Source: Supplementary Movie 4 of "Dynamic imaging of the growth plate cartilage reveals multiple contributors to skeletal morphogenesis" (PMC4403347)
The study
The authors keep embryonic day 8 chick metacarpals (a forelimb long-bone cartilage) alive in organ culture, held in agarose grooves, film them by two-photon microscopy, and track individual cells to ask which cell behaviours accompany cartilage growth.

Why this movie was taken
It displays the tracking of cells in the proliferative zone of the growth plate. The cells carried cytoplasmic GFP, delivered by a retrovirus injected into the limb bud at day 3; no other treatment is stated. The GFP image is not shown here. Each red dot is one segmented cell, and each line is a cell's track, coloured by time; no colour key is printed. Whole tracks are already drawn in the first frame, so the dots' positions show the current time. Single panel, 56 frames, about 1 h apart; the printed clock runs from 0:00:00 to 55:00:06 (h:min:s). Scale bar 40 µm. The bone's long axis is probably vertical, but neither end is labelled. It is not stated whether all tracked cells are shown.

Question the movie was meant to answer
How do individual proliferative-zone cells move over time, and is there any pattern in their movement across the tissue?

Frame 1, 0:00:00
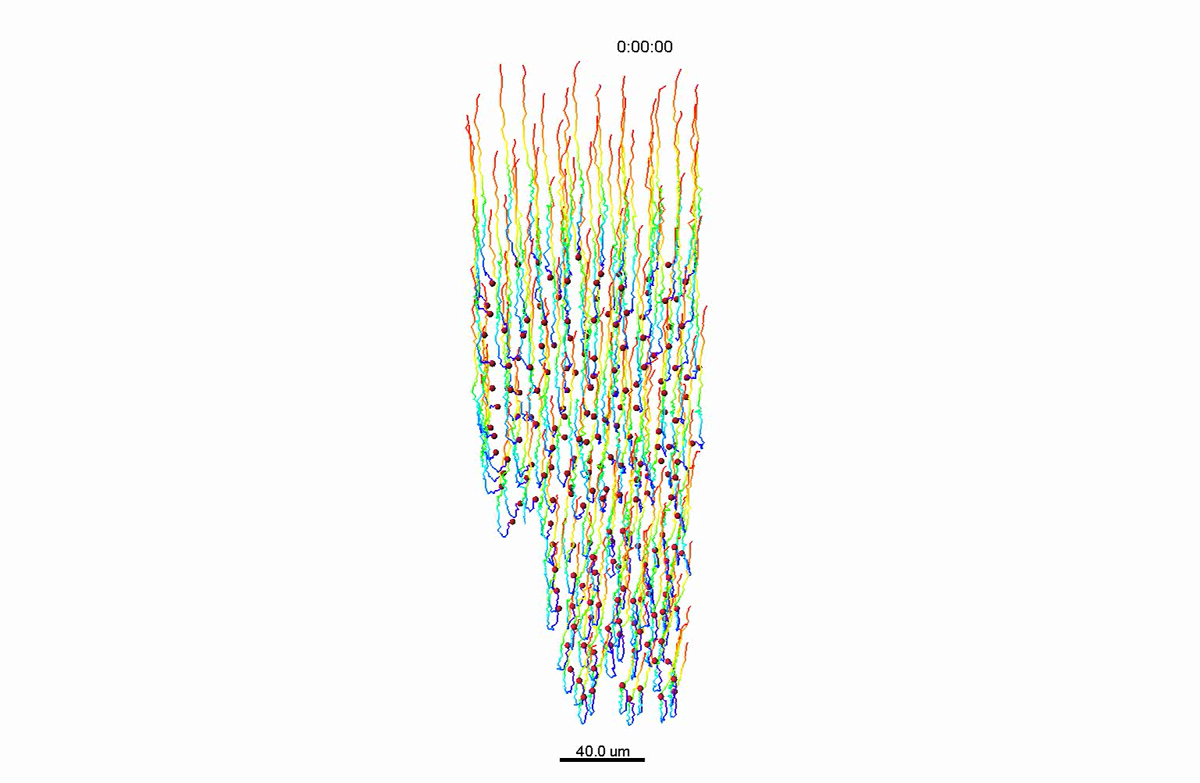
Proliferative-zone chondrocytes in this day 8 metacarpal lie within a matrix they secrete themselves, rich in type II collagen and aggrecan. From other work, these cells are typically flattened across the bone's long axis; in chick metacarpals they divide across that axis, and some daughters later pivot or intercalate toward it (PMC5634781), while PTHrP and Ihh signalling balances proliferation against hypertrophy. Division, matrix deposition and cell enlargement can all push neighbours apart, so a chondrocyte may travel far without crawling. Tracking asks whether cells wander individually or are carried along in an ordered way, and whether displacement depends on position.

At time zero, the tracked chondrocytes occupy a densely sampled block roughly 210 µm long and 100 µm wide. Each dot marks only a cell's position, so shape, division and matrix are not visible. The pre-drawn tracks preview mostly parallel, lengthwise paths with small sideways jitter, as expected if the matrix holds neighbours together. Many cells, especially toward the lower end, appear due to make a short early detour before turning upward, perhaps as the explant settles. Paths seem longer for cells starting nearer the upper end, which hints at cumulative tissue expansion; uniform drift of the explant would move all cells equally. The coming frames must test this.

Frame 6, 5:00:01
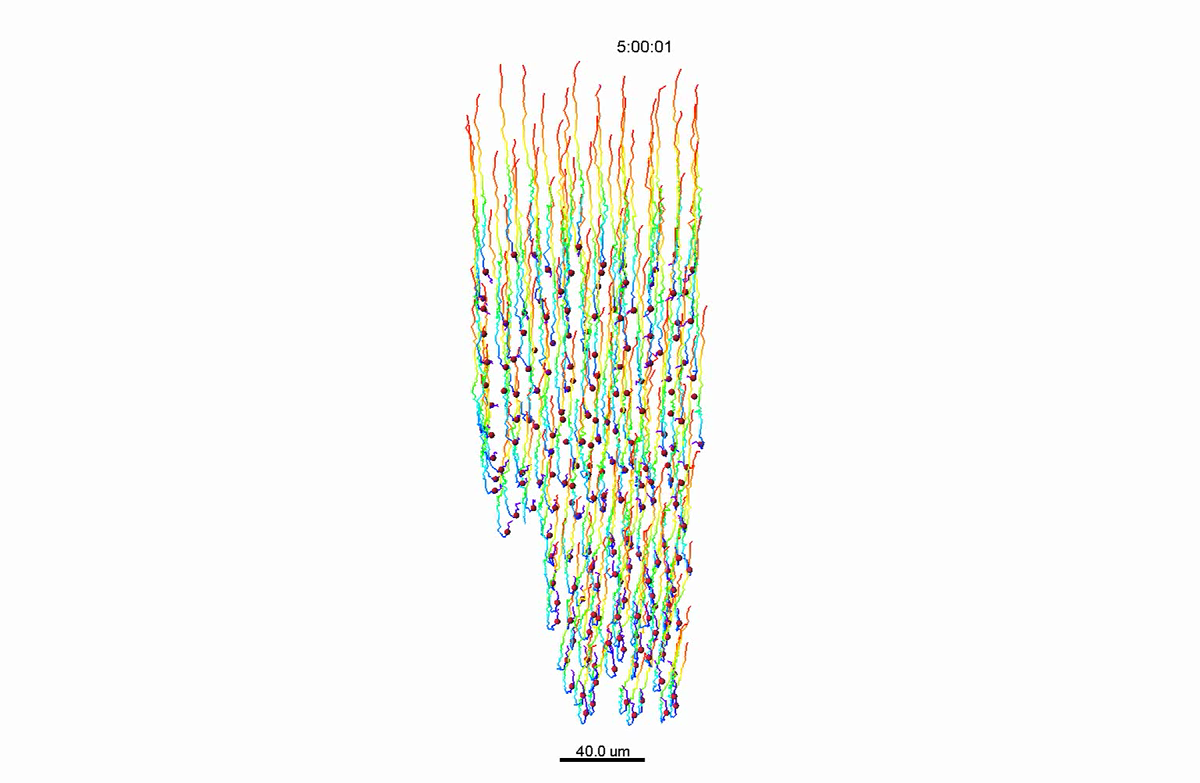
The cartilage is expanding in both length and width, so its chondrocytes are spreading apart rather than all drifting one way. Over these five hours, cells near the upper end move up roughly 4 µm, those at the lower end move down about 7 µm, and those on the two flanks shift outward about 3 µm each. Cells partway between move much less, descending about 2 µm. This amounts to roughly 6% stretch in each direction, or about 1.3% per hour, with neighbours largely keeping their order, which argues against independent wandering. The lowest third of the block stretches less, only about 2 to 3%, so the expansion is not uniform along the axis.

The lower cells' early detour is therefore part of this spreading, not simple settling as I suggested; rigid drift cannot send the ends in opposite directions. Such two-way spreading probably reflects osmotic swelling of the aggrecan-rich matrix, cell enlargement, or both as the explant adjusts to culture; position data cannot separate them. The nearly stationary level may depend on how the explant is held or aligned, so it need not mark a special zone.

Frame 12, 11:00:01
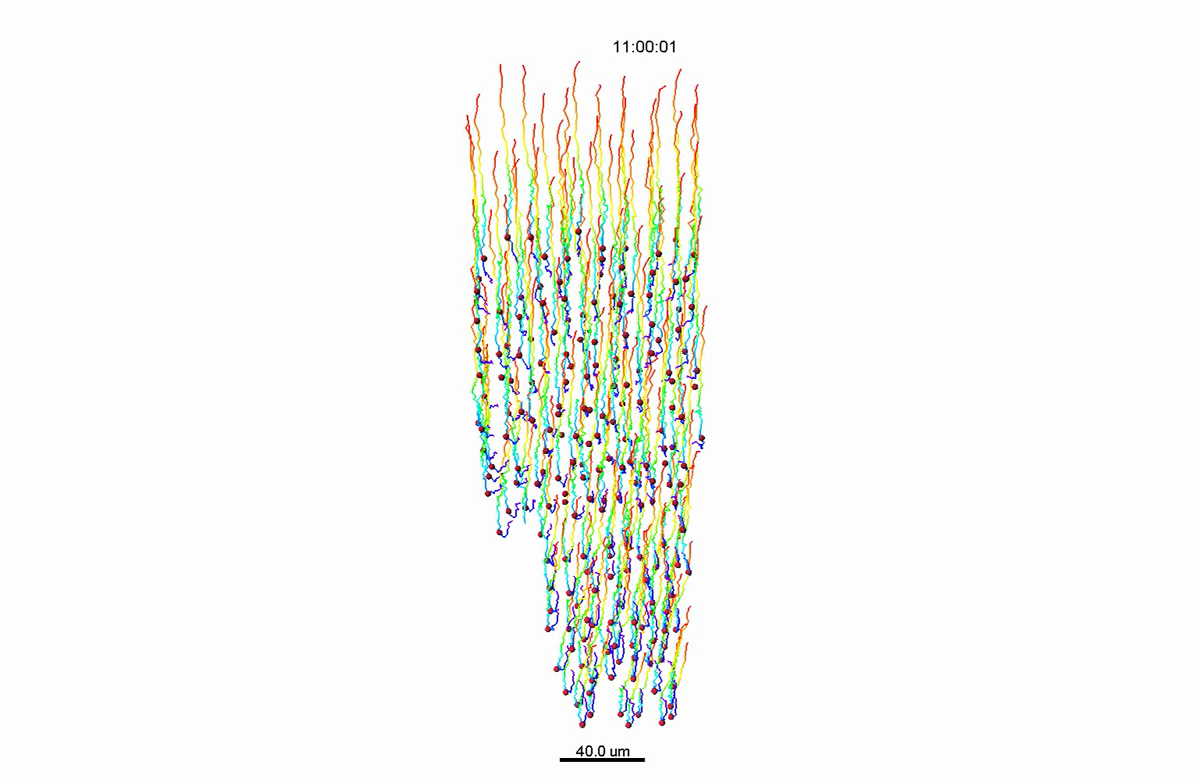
The cartilage keeps stretching lengthwise, but around hour 7 it nearly stops widening and begins to be carried toward the upper end as well. Until then it continues the earlier two-way spreading, at about 1.1% per hour both along and across the axis; afterwards lengthening holds near 1% per hour while widening falls to about 0.4%. Over all six hours, upper cells rise about 7 µm, mid-block cells 1 to 2 µm, and lower cells descend about 5 µm. The tissue gains 6 to 7% in length and about 4% in width.

At hour 7 every level gains about 1.5 µm per hour of upward motion: upper cells quicken from 0.4 to 2 µm per hour, and the descent of the lower cells drops from 1.8 to about 0.6. A step shared by all levels points to the explant shifting, or to expansion of cartilage below, rather than to stretch inside the block. Left-flank cells move out about 3 µm and the right flank hardly shifts, while the lower end sways left, so a slight sideways resettling adds to genuine widening.

Lengthwise growth outpacing widening would fit an anisotropic matrix or daughter-cell rearrangement, but swelling remains possible. The lowest cells now sit near the turning points of their tracks.

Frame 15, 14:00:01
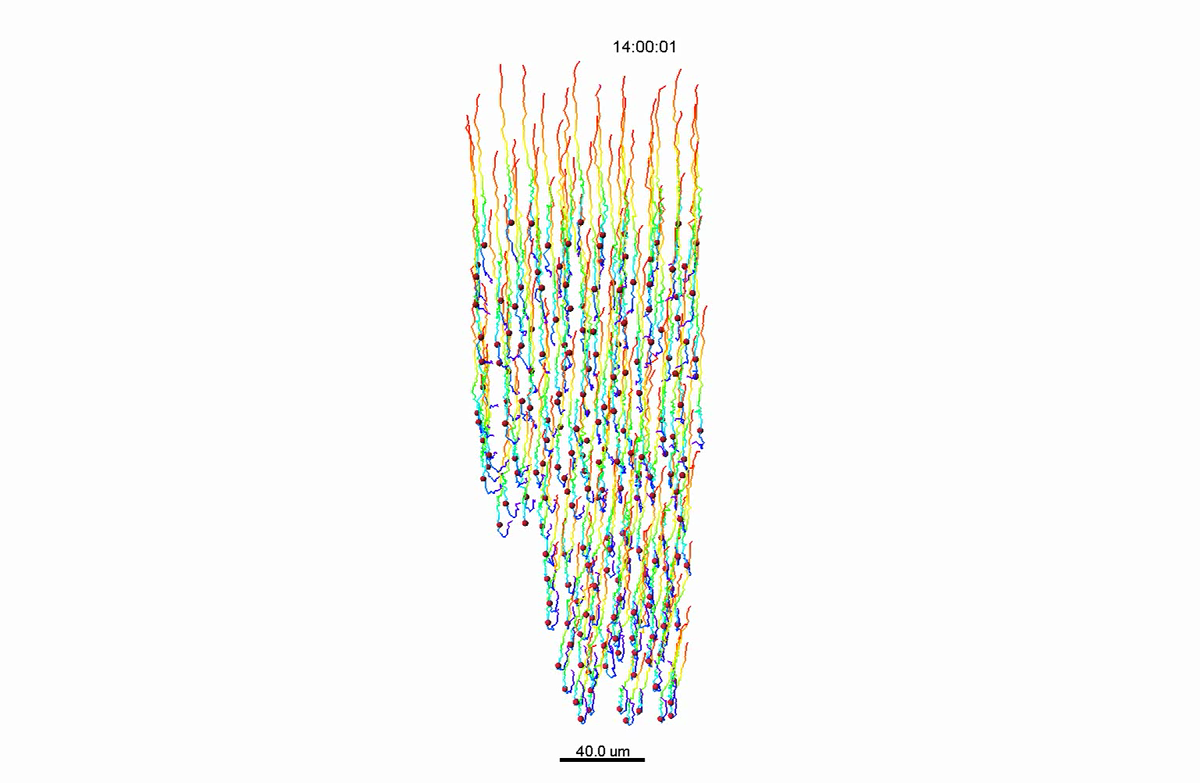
The lowest chondrocytes have now reversed, so the whole sampled cartilage moves toward the upper end while still stretching. Over these three hours, cells at the lower end rise about 2 µm, those midway about 4 to 5 µm and those near the top about 6 to 7 µm. The shared rise need not involve growth inside the block, but the difference of 4 to 5 µm implies roughly 2% elongation. That is about 0.65% per hour, clearly slower than the 1% or so of the preceding hours. Neighbours still keep their order and the flanks barely shift, so elongation now occurs with little detectable widening, which makes even swelling a less complete explanation.

The stationary level noted earlier was not a fixed feature of the tissue, since it has now moved to or beyond the lower edge. Expansion of untracked cartilage below, perhaps by enlarging cells, could be lifting the block; slippage of the explant in its groove would look the same. The falling rate suggests that the first burst of expansion is fading.

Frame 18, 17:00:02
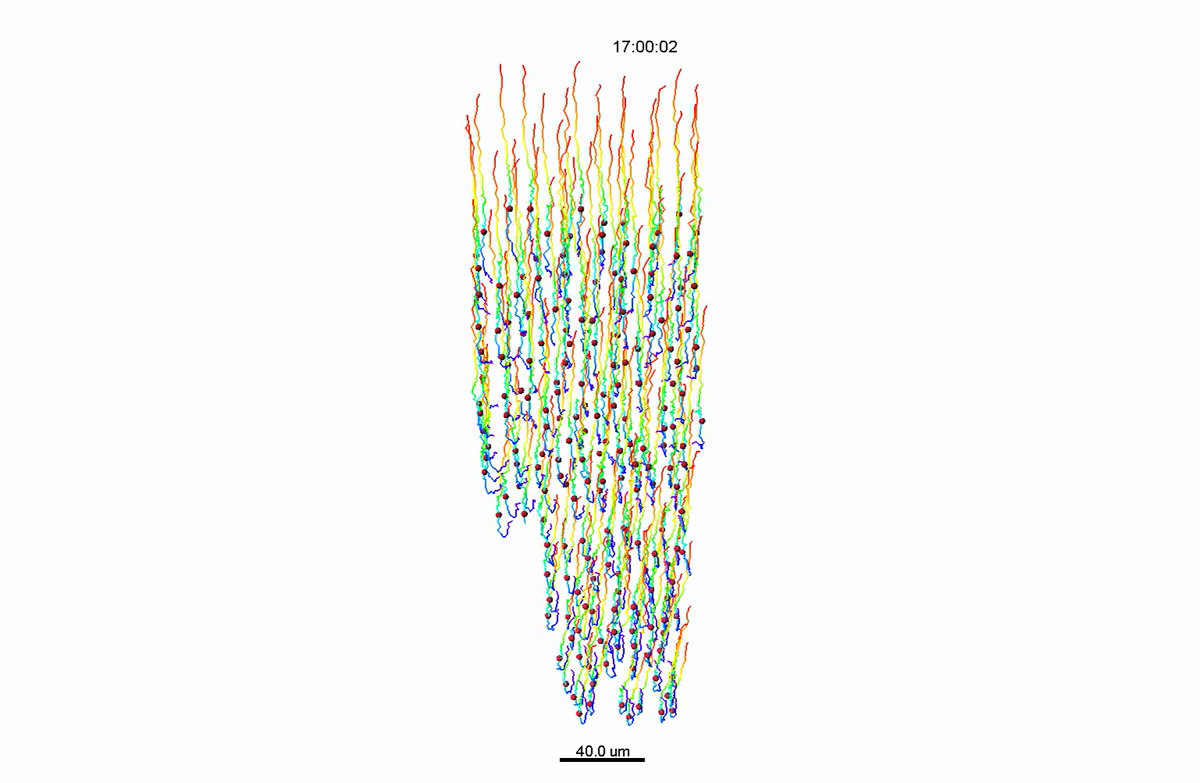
The cartilage is still lengthening, with the chondrocytes carried toward the upper end in proportion to their position along the axis, but the rate keeps falling. Over these three hours, cells at the lower edge rise about 2.5 µm, those midway about 4.5 µm and those near the top 5 to 6 µm. The gap of about 3 µm means roughly 1.4% elongation. The graded rise suggests that growth is spread through the block, each level adding a little and pushing the cells above it, rather than arising at one site.

Elongation ran near 1.3% per hour at first, about 0.65% over the previous three hours, and is now a little under 0.5%. Such a smooth decline probably reflects a brief adjustment to culture, such as matrix swelling, running its course and leaving slower growth by matrix deposition, cell enlargement and division. The flanks nearly hold their width, so what growth remains is strongly lengthwise. The shared rise of about 2.5 µm could still be slippage, but slippage cannot produce the gradient.

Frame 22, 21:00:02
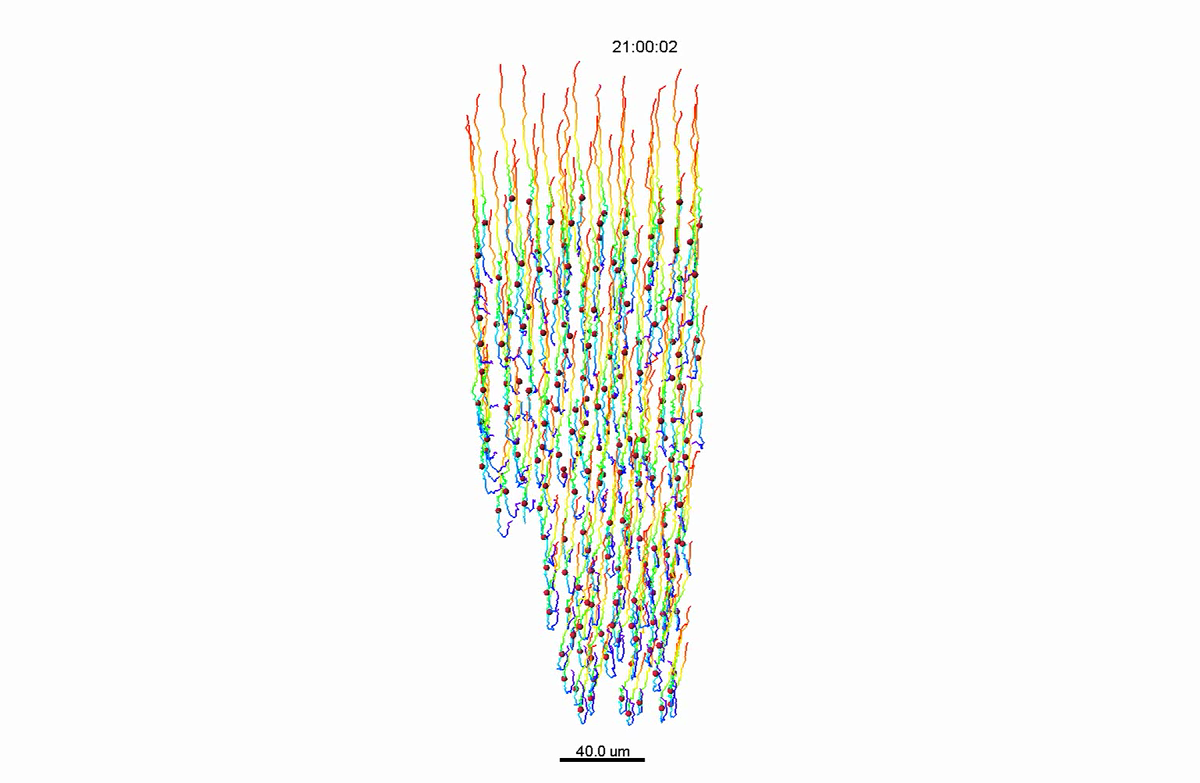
The cartilage is still lengthening in the same ordered way, but more slowly again. Over these four hours, chondrocytes near the upper end rise about 5 µm, those midway 3 to 4 µm and those at the lower edge about 2 µm. The difference of roughly 3 µm means a little over 1% elongation, or about 0.3% per hour, against nearly 0.5% just before.

The shared rise slows along with the stretch, which weakly favours growth driving both, since slippage need not follow elongation. Matrix deposition, division or cell enlargement may have eased off, or the explant may be meeting resistance in its groove; cell positions cannot tell these apart. The upper cells still have some 60 µm of track ahead in 34 hours, so on average they must move faster than now, making this a lull rather than arrest. The flanks do not widen, so slower lengthwise growth is not being redirected sideways.

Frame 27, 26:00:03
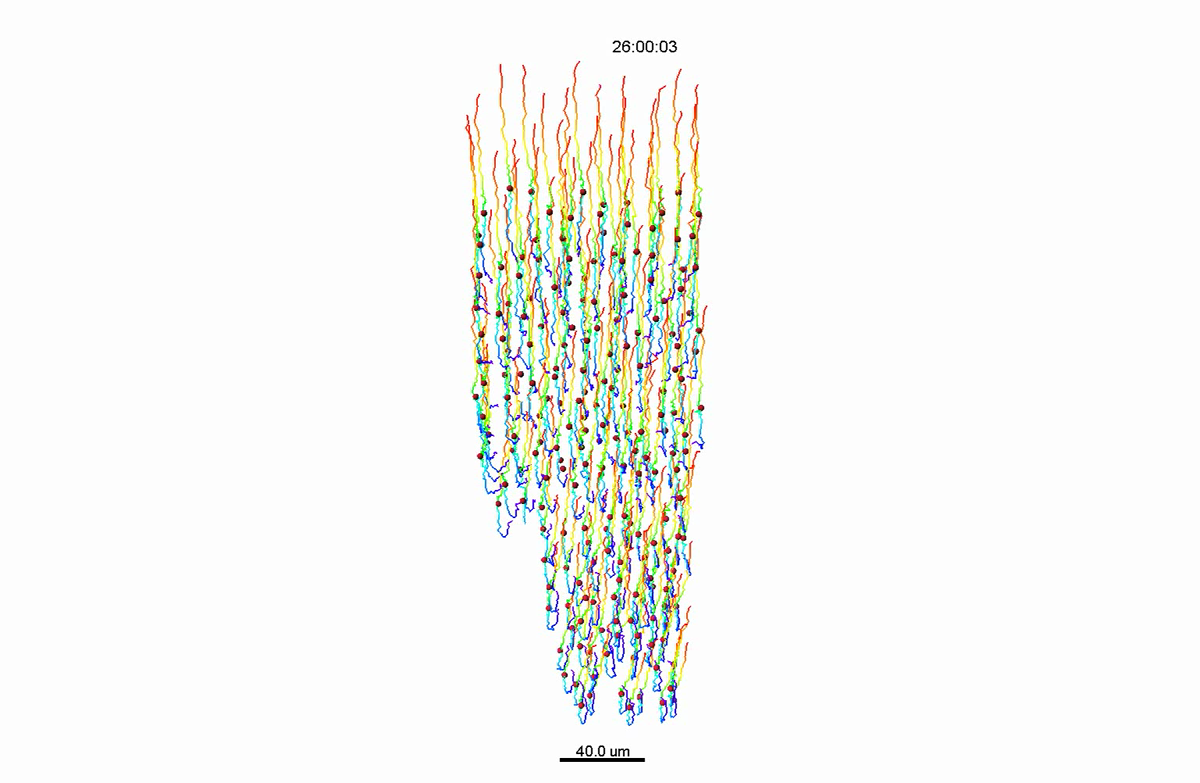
The cartilage remains in its lull, and its lengthening has slowed a little further. Over these five hours, chondrocytes near the upper end rise about 4 µm, those midway about 3 µm and those at the lower edge about 2 µm. That leaves roughly 2 µm of stretch across the block, about 1% or 0.2% per hour, compared with 0.3% before. The gain is now close to the jitter of single cells, so it shows only because the cells move together: the graded rise persists, the neighbours I can follow mostly keep their order, and width scarcely changes.

This gradual slowing argues against a single jolt or slip of the explant. Slower matrix deposition, division or cell enlargement could explain it, as could compression against the agarose. The upper cells must still cover 55 to 60 µm in 29 hours, about twice their present speed, so the cartilage has probably not exhausted its capacity to grow, though later slippage could also supply some of that travel.

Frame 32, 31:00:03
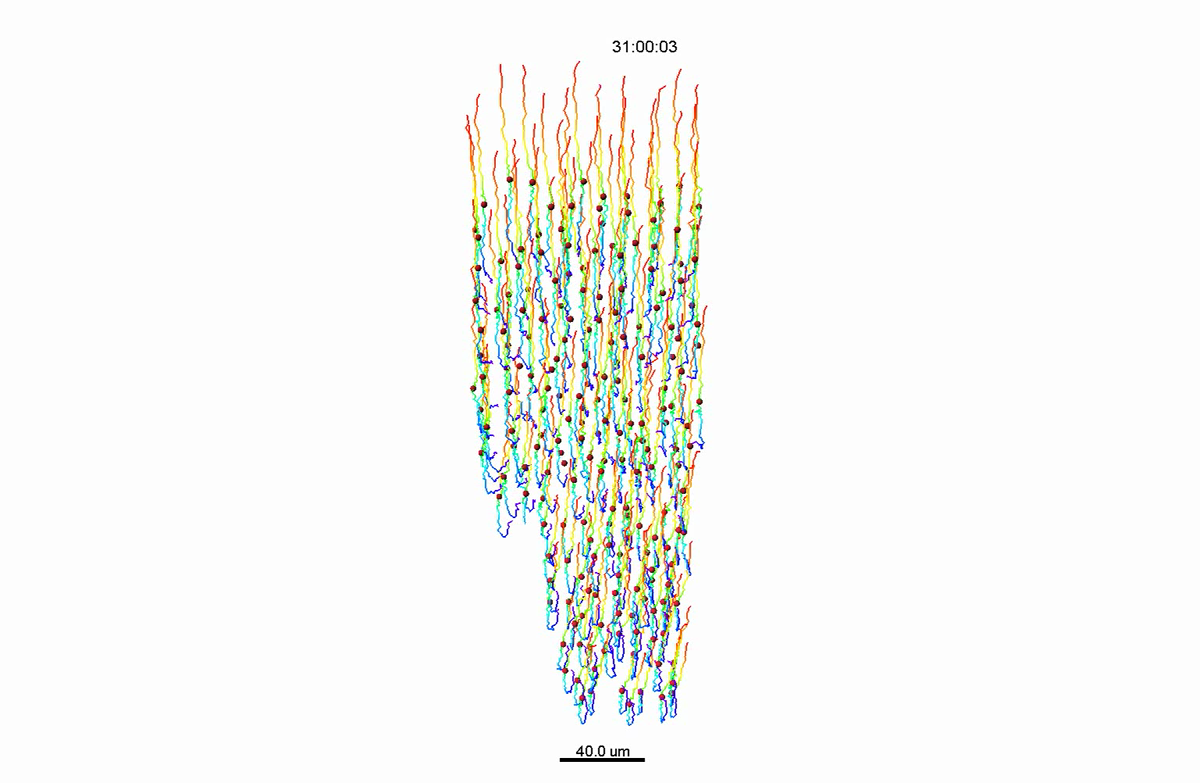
The cartilage stays in its lull, but its lengthening is no longer clearly slowing. Over these five hours, chondrocytes near the upper end rise about 4 µm and those at the lower edge about 2 µm, with mid-block cells mostly in between. The roughly 2 µm of stretch is about 0.2% per hour, as before. The rise is gradual rather than a single jump, the neighbours I can follow keep their order, and the width is nearly unchanged.

A low but persistent rate suggests that some growth continues. Division alone mainly partitions existing volume, so continued elongation probably needs new matrix, cell enlargement or inward rearrangement of cells, although slow relaxation of already stretched tissue could contribute.

The leading upper cells still have about 52 to 55 µm to cover in 24 hours, between two and three times their present speed. A marked acceleration must follow; whether it grades along the axis will help separate renewed stretch from slippage.

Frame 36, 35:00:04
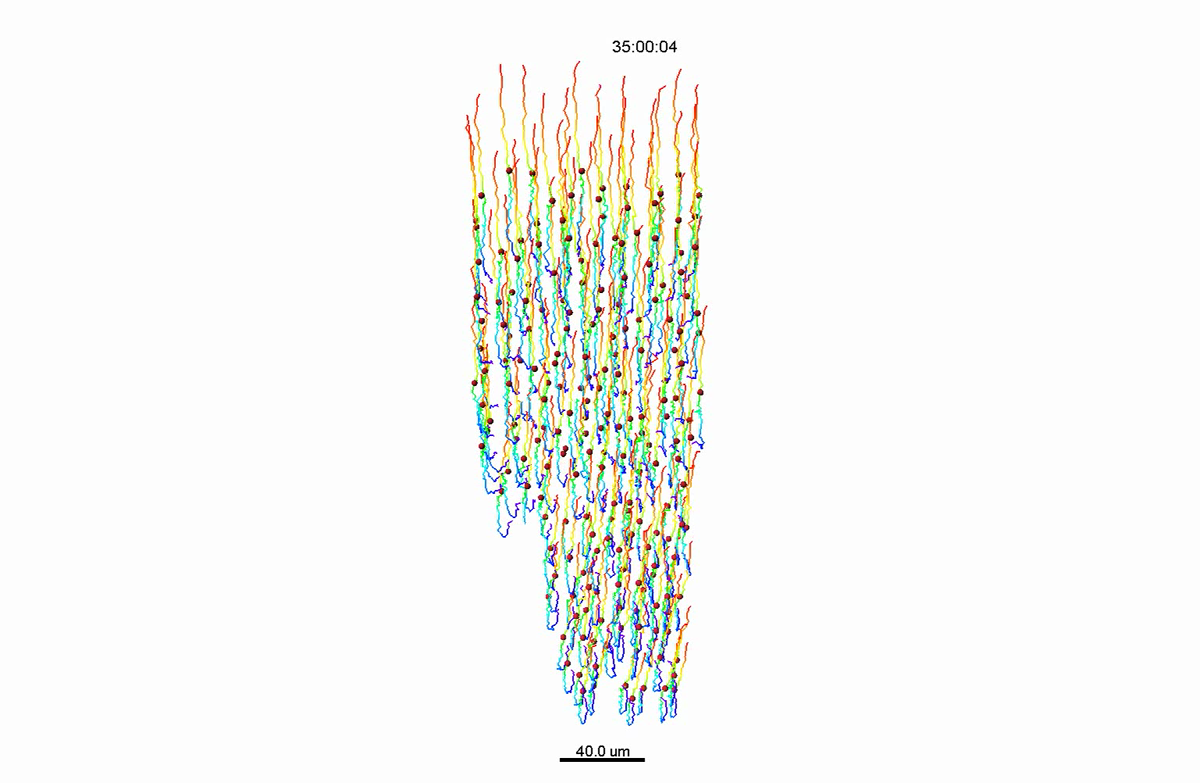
The cartilage is now carried toward the upper end a little faster, but its own elongation has hardly picked up. Over these four hours, upper chondrocytes rise about 4 to 4.5 µm and those at the lower edge about 3 µm, with mid-block cells roughly between, or about 1.1 and 0.7 µm per hour against 0.8 and 0.4 to 0.5 before. Both ends quicken by a similar amount, mostly in the last hour, so the stretch stays near 2 µm, still about 0.2% per hour. This is a weak start to the expected acceleration.

A shared rise could mean that cartilage below the block is expanding and pushing it up, or that the explant is creeping along its groove. The lowest cells edge right by about 1 µm while upper cells hold their line, and the right flank rises about 1 µm more than the left, so a slight tilt or bend of the explant probably contributes. Width and neighbour order hold. The leading cells still have about 50 µm to cover in 20 hours, more than twice their present speed.

